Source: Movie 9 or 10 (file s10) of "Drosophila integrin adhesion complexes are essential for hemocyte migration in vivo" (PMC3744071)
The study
The authors film hemocytes (immune cells) of the dorsal patches in living Drosophila pupae and use hemocyte-specific RNAi to test what integrins and other adhesion-related proteins do in migration and in the response to wounds.

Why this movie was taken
It belongs to the wounding assay. GFP, driven by hmlΔ-GAL4, labels hemocytes (white). They also express RNAi against myospheroid, the βPS integrin subunit (Movie 9), or rhea, the talin homologue (Movie 10). The epithelium was wounded with a pulsed UV laser. Left panel: before wounding (10 time points); right panel: after (30 time points); same pupa. The panels appear to play one after the other, the inactive one held still. Confocal, one frame per 2 min. Clocks (hours:minutes, apparently after pupa formation) run 03:00-03:18 and 03:21-04:19. The white ellipse presumably marks the wound. Scale bars 10 µm.

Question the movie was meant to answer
How do hemocytes with this knockdown move and orient their protrusions before and after a wound?

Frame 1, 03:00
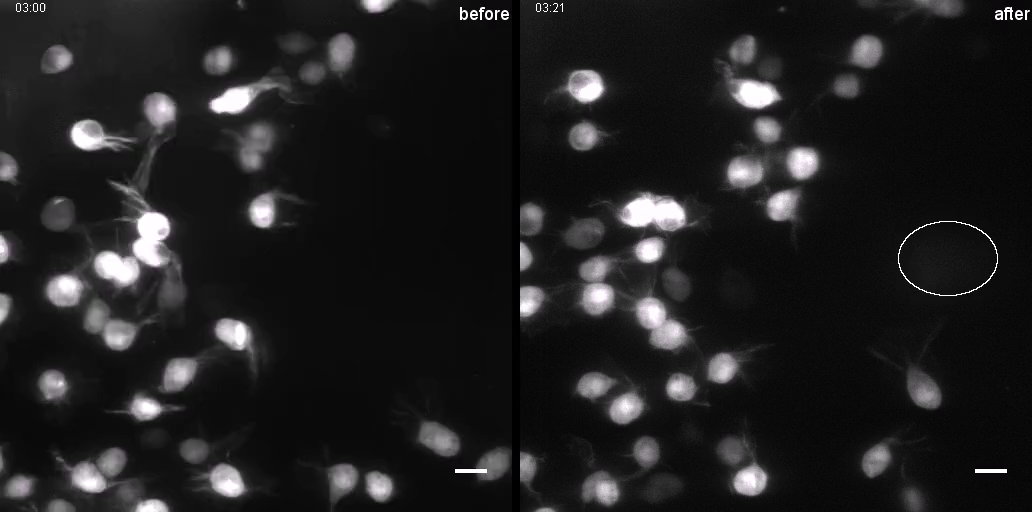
Hemocytes, the macrophage-like blood cells of the fly, form the dorsal patches beneath the epidermis of this young pupa. Normally, a hemocyte crawls by pushing out actin-driven lamellipodia and filopodia. Integrins bind extracellular matrix and talin couples them to actin, so that the protrusion can grip and myosin contraction can pull the body forward. Damaged epithelium releases cues, with hydrogen peroxide implicated in fly embryo wounds (PMC3629559), that can bias protrusions and draw hemocytes in. Here RNAi very probably targets βPS integrin, as the order of the study's movies indicates, so the experiment asks whether hemocytes with a weakened clutch can still move, and still sense and point toward a wound.

Before wounding, the GFP-filled hemocytes are mostly compact and rounded, singly or in small clusters. They still assemble protrusions: many extend thin, often bundled processes, commonly from one side, while broad spread lamellae are scarce. This suggests that actin assembly and some polarity persist while spreading is poor, probably from weak adhesion, although no control is shown here. Dark hollows in a few bodies may be vacuoles or phagosomes.

The held 03:21 post-wound image shows no labelled hemocyte inside the marked site. A nearby cell has processes on its wound-facing side, but one still image cannot establish a response or migration.

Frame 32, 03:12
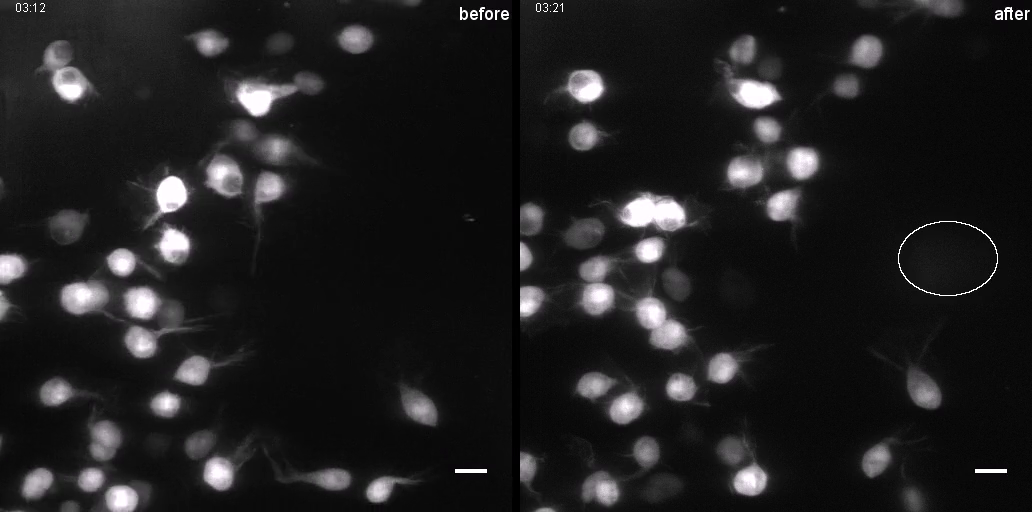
Before wounding, these hemocytes remake their protrusions within minutes, but the bodies often do not follow. One bright cell replaces its one-sided bundle with stubby projections by 03:04, then with short spikes around its body. A neighbour to its wound-facing side shifts about 8 µm by 03:06 and then stays put, while it points its process in one direction after another, ending with one about 25 µm long. Actin assembly and retraction evidently continue; probably the extensions grip too poorly to pull the body far or fix an axis.

Displacement is uneven. A cell with a long process apparently swings about 20 µm in the first two minutes while its tip stays near the bright cell, then shortens the process, rounds up and stays, carrying a dark round hollow. That swing looks more like tether recoil or passive displacement than crawling. An isolated cell instead advances about 10 µm in 12 minutes, in the direction of its processes, so some traction probably remains.

That isolated cell is probably the one noted near the wound at 03:21; its processes already pointed that way, so their orientation then is not evidence of wound sensing.

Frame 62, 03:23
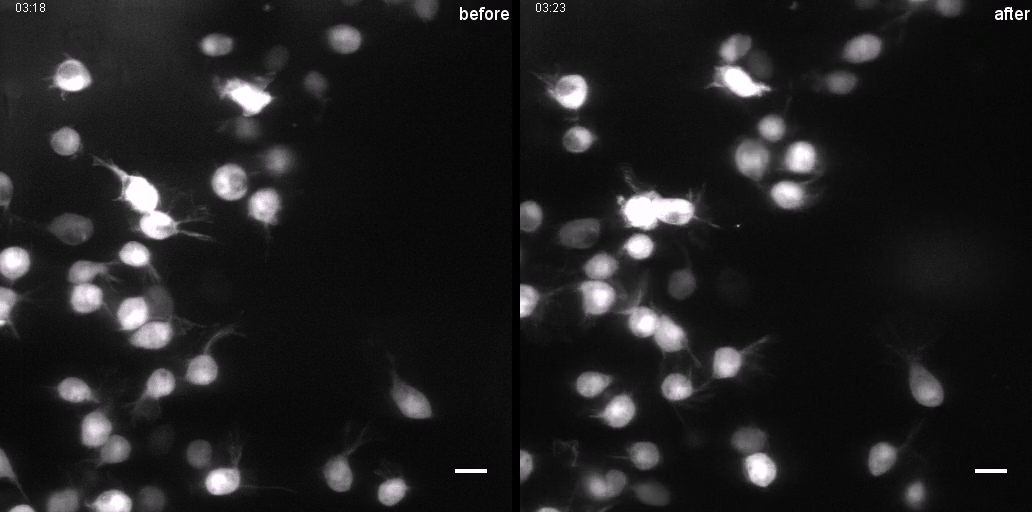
Before the wound, these hemocytes keep repolarising, and now some bodies do follow, though not always for long. The bright cell extends a bundle away from the future wound by 03:14; its body follows about 10 µm by 03:18 and lies some 17 µm from its 03:12 position by 03:23. The neighbour with the 25 µm process retracts most of it while its body shifts some 6 µm along that axis by 03:18, then slips back about 4 µm by 03:23. Residual adhesion could give this traction without holding it. When the bright cell touches a second cell, their processes point apart, suggesting the contact repulsion known from embryonic fly hemocytes (PMC4398973), yet the bodies stay paired to 03:23.

Another cell, lying beyond the isolated one from the wound site, withdraws a long bent process after 03:14 and, by 03:18, points new ones toward the future wound side; it keeps advancing that way afterward. The isolated cell likewise continues its earlier course. Both headings therefore predate the damage. The hemocyte that swung earlier stays rounded among its neighbours.

By 03:23 the wound site glows faintly, probably autofluorescent damage, but holds no hemocyte. Processes still point in varied directions; two minutes after the first post-wound image, no collective turn is evident.

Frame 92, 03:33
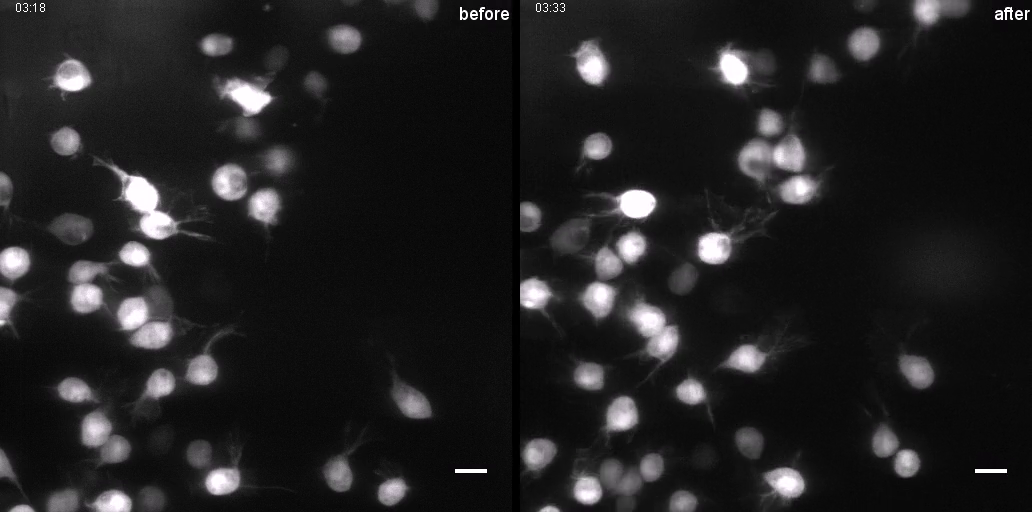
Contact now ends in separation, as contact repulsion would predict. The bright cell's partner largely holds position until 03:27 while it spreads a ribbed, fan-like lamella about 20 µm away from the contact. Its body then moves about 12 µm by 03:31, stretching a thin link between the cells that parts by then, while the bright cell shifts back slightly and regrows processes on the opposite side. The partner thus built a broad actin-rich protrusion and probably gained enough traction to move, so poor spreading is not universal among these cells.

The fan faces roughly toward the wound, but also the free space away from the neighbour, so wound sensing is unproven. A second hemocyte, at the patch edge, likewise fans out on its wound side and advances about 6 µm, along its pre-wound course. The isolated cell keeps its pace at about 0.7 µm/min and comes some 5 µm closer to the wound, with no sign of speeding up.

Elsewhere, one cell extends a process away from the wound at 03:27, then withdraws it. Twelve minutes after the first post-wound image, no hemocyte has entered the site, and no collective turn is visible.

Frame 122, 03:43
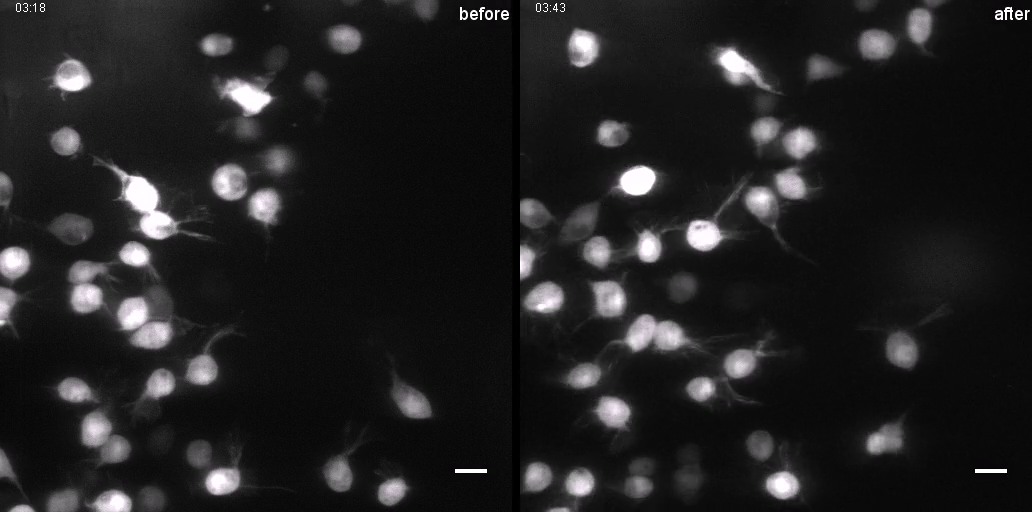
The most productive movement now comes from a hemocyte leaving a cluster at the patch edge, the same cell that swung abruptly at the start. It sends out long processes by 03:35, and its body follows for about 12 µm by 03:43, so these cells can still sometimes turn protrusion into traction. Its process curves toward the wound side, but that also leads away from its neighbours.

The two fan-bearing cells show the opposite. The bright cell's former partner breaks its fan into bundles pointing various ways and drifts back about 5 µm. The other slips back some 8 µm by 03:41 while its fan narrows into a long process, then largely recovers. Broad protrusions therefore do not guarantee progress; probably they grip poorly.

The isolated cell advances about 8 µm, only half of it toward the wound, and by 03:43 forks, one branch facing the wound and the other away from it. Two cells behind it come to overlap rather than separate, so contact repulsion is not universal. Within the patch, one cell of a touching pair spreads a faint, cup-shaped rim from 03:41. More edge cells now have processes on the wound side, which is also open space; at 22 minutes none has entered the wound.

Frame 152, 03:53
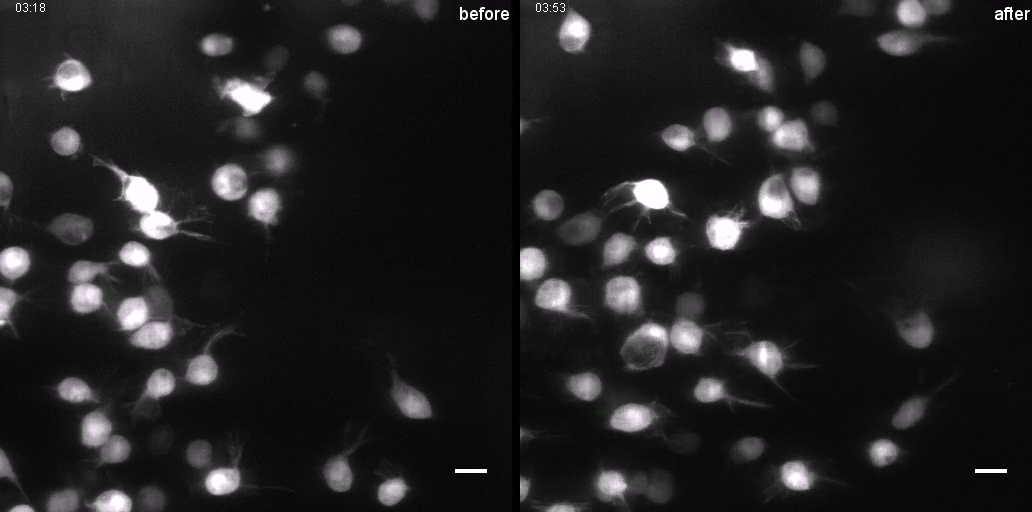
A hemocyte in the clustered pair now appears to engulf something large. Its thin GFP-bearing rim, still faint at 03:43, surrounds an elongated dark body by 03:47, and cell and cargo then contract into a rounded form about 14 µm across by 03:53. Hemocytes clear dying larval tissue during metamorphosis (PMC3863427), so phagocytosis is likely, but the cargo is unlabelled; a giant fluid vacuole could look similar. If it is uptake, these cells can still wrap membrane around a target despite the knockdown. The hemocyte that left the cluster retracts its long process by 03:45 and again shows a dark round hollow from 03:49; it carried one before wounding too, so this need not be new uptake.

Migration stays uneven. The bright cell swings its processes from one side to the opposite within ten minutes, while the patch-edge cell that had fanned and slipped gains about 8 µm toward open space. The isolated cell advances another 8 µm toward the wound side, at its usual pace. The two overlapping cells behind it separate, so their overlap was only transient; one now extends toward the wound side, but also away from its partner. None has entered the wound at 32 minutes.

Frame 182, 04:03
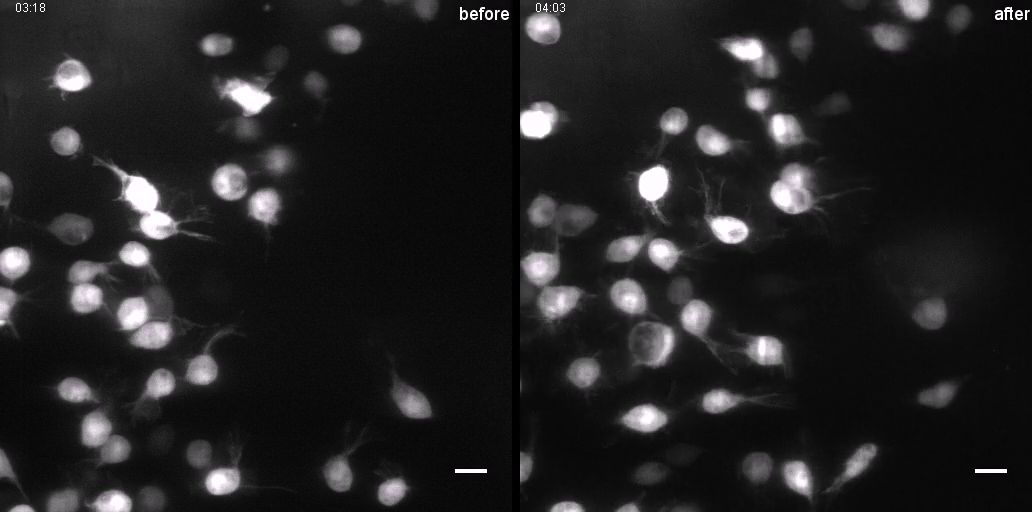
The hemocytes nearest the wound still migrate individually rather than as a recruited group. The isolated cell gains about 7 µm toward it, close to its earlier pace, and now sits at the edge of the faint wound glow, rounded and with few processes. A second cell behind it follows its process for about 11 µm and comes some 7 µm closer, although by 04:03 it has turned onto a course past the wound. A third elongates and moves some 8 µm away, so nearness to damage does not set direction.

The bright cell and its former partner reconnect by thin processes around 03:59. The link is gone by 04:03 and their processes point elsewhere, yet neither body makes much net movement: contact here redirects protrusions without separating the cells. Other patch-edge cells hold processes about 20 µm long on their wound side but advance only about 5 µm, consistent with poor grip.

The hollow cell stays about 14 µm wide, so no digestion is evident. At 42 minutes, no hemocyte has clearly entered the wound.

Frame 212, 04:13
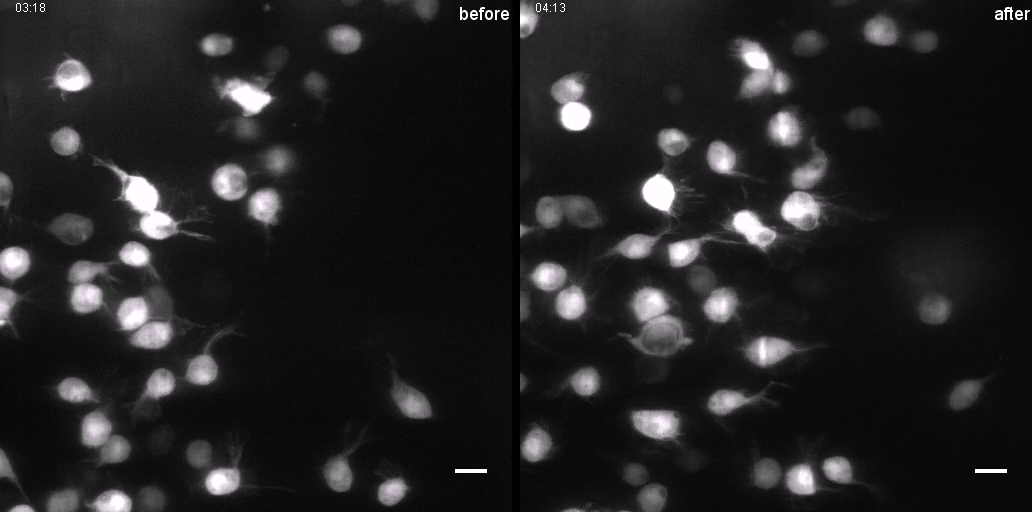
The cell closest to the damage has nearly stopped: the isolated hemocyte, which had averaged 0.7-0.8 µm/min, shifts only about 2 µm and stays rounded at the edge of the wound glow. Arrest by wound cues and simple loss of grip would look alike. The cell behind it follows its process another 8 µm, now purely past the wound, and the cell that had elongated away rounds up.

Within the patch, the bright cell rebuilds its spikes on different sides every few minutes but moves only about 3 µm, so actin turnover remains poorly coupled to travel. Its former partner gains about 7 µm toward the wound side, trailing long processes, and bulges around a dark hollow, possibly a vacuole or phagosome. Two neighbours touch at 04:07 and part by 04:13. Another bright cell, round and without processes, jumps about 10 µm in the last two minutes, more like release or passive displacement than crawling.

The large hollow cell extends processes from both flanks, so its inclusion does not prevent protrusion. At 52 minutes, no recruitment into the wound is evident.

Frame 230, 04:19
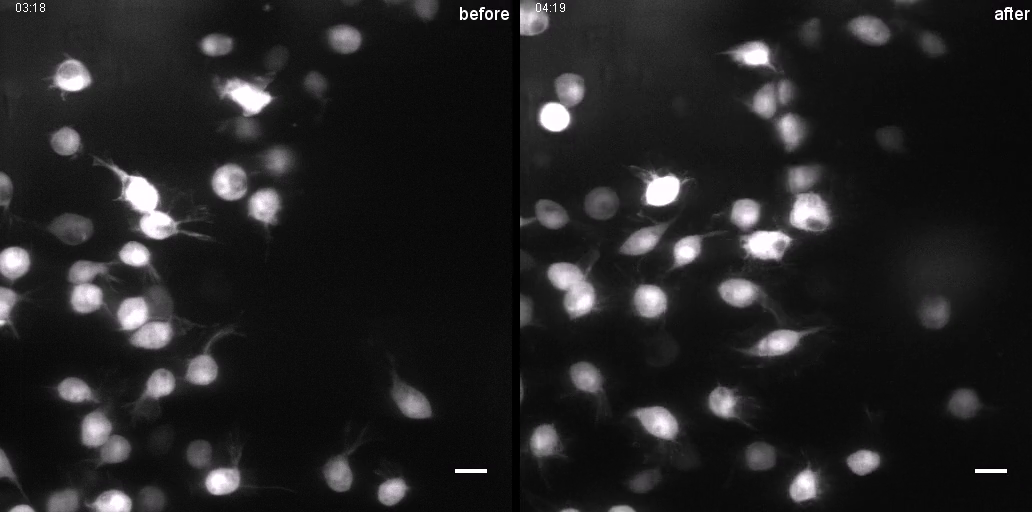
Some hemocytes now shift suddenly in ways that suggest weak anchorage. Two neighbours beside the bright cell move together, each by about 14 µm in the same direction, between 04:15 and 04:17, while the bright cell barely moves; such matched displacement fits passive carriage or a pull better than two independent crawls. By 04:19 only one remains clearly visible. The large hollow cell fades from the focal plane by 04:15 while its neighbours stay sharp, so it has probably detached or moved in depth, and its cargo's fate cannot be followed. A bright, round cell without processes slides some 7 µm in the last two minutes, probably passively.

Actin assembly continues: the bright cell swings its bundle through several directions and ends with a crown of spikes, and its former partner bristles all round, still holding its hollow.

The isolated cell stays put at the wound glow, and the cell behind it withdraws its process and rounds up. After 58 minutes, these hemocytes still protrude and sometimes crawl, but show no collective recruitment; impaired sensing and impaired grip would look alike here.

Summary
Hemocytes crawl when actin-driven protrusions grip matrix through integrin and talin and contraction pulls the body along; RNAi here very probably depletes βPS integrin. Before wounding (03:00-03:18), the hemocytes were mostly compact, with thin, bundled processes rebuilt within minutes. Bodies followed unevenly, though one isolated cell advanced at about 0.7 µm/min. After wounding, protrusion continued. Between 03:23 and 03:31 one cell separated from its bright neighbour behind a fan-like lamella, but by 03:43 it had slipped back. A patch-edge cell followed its processes for about 12 µm, so some traction remained. From 03:41 to 03:53 one cell appeared to enclose a large dark body. The isolated cell reached the edge of the wound glow by 04:03 without speeding up, then nearly stopped, while the bright cell kept reorienting its spikes with little travel. By 04:19 no hemocyte had clearly entered the wound. Actin assembly thus persisted, but was probably coupled poorly to movement.

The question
Partly. These hemocytes protrude actively and sometimes crawl, before and after wounding, but bodies often lag behind or slip. No collective turning or recruitment appears at 03:23, 03:43, 04:03 or 04:19. A weak bias cannot be excluded: the two cells nearest the wound ended roughly 20-25 µm closer, and several patch-edge cells extended wound-side processes. However, the isolated cell was already on that course before wounding, its follower finally headed past the wound, and the wound side is also open space. In the study's wounding movie that is very probably the control, a hemocyte starting about 48 µm from the wound centre covered some 35 µm toward it by 03:35, overlapped the wound by 03:37, and a second arrived later. Here the nearest cell started at about 43 µm and only reached the edge after 42 minutes. Approximate tracking of all cells, however, showed similar typical speeds in the two pupae, so the contrast rests on a few cells near one wound each. The comparison fits reduced recruitment but cannot separate impaired sensing from impaired grip.

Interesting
1. A cell formed a GFP-bearing rim around a large dark body (from 03:41, complete by 03:47; still hollow at 04:13). Uptake could persist despite the knockdown; with βPS reduced, the other fly β integrin, βν, a known phagocytic receptor with αPS3 (PMC7203660), might contribute. Hollow cells also occur in the control movies, so hollows alone are not a knockdown effect. Moderate confidence in engulfment, low in mechanism. Test with membrane, apoptotic and acidification markers, plus βν loss.

2. Contact had mixed outcomes: separation by 03:31, transient overlap around 03:35-03:49, and reconnection at 03:59 without repulsion. In fly embryos, hemocyte repulsion depends on coupled actin networks (PMC4398973), so weak grip may leave contact sensing intact but make separation unreliable. Moderate confidence in the behaviour, low in the cause. Test by tracking collisions in control and knockdown cells with actin and microtubule reporters.

3. Some cells jumped 10-14 µm within two minutes (04:11-04:13, 04:15-04:17), two of them by the same distance in the same direction. Weakly anchored cells may be carried by hemolymph or tissue movement, or pulled by a tether. Speed alone is no proof, since a polarised control cell crossed about 12 µm in two minutes; the matched direction and the round, process-free form of the single jumper are the better evidence. Moderate confidence, though misidentification between frames is possible. Test with fast volumetric imaging, tracer beads and an epithelial marker.

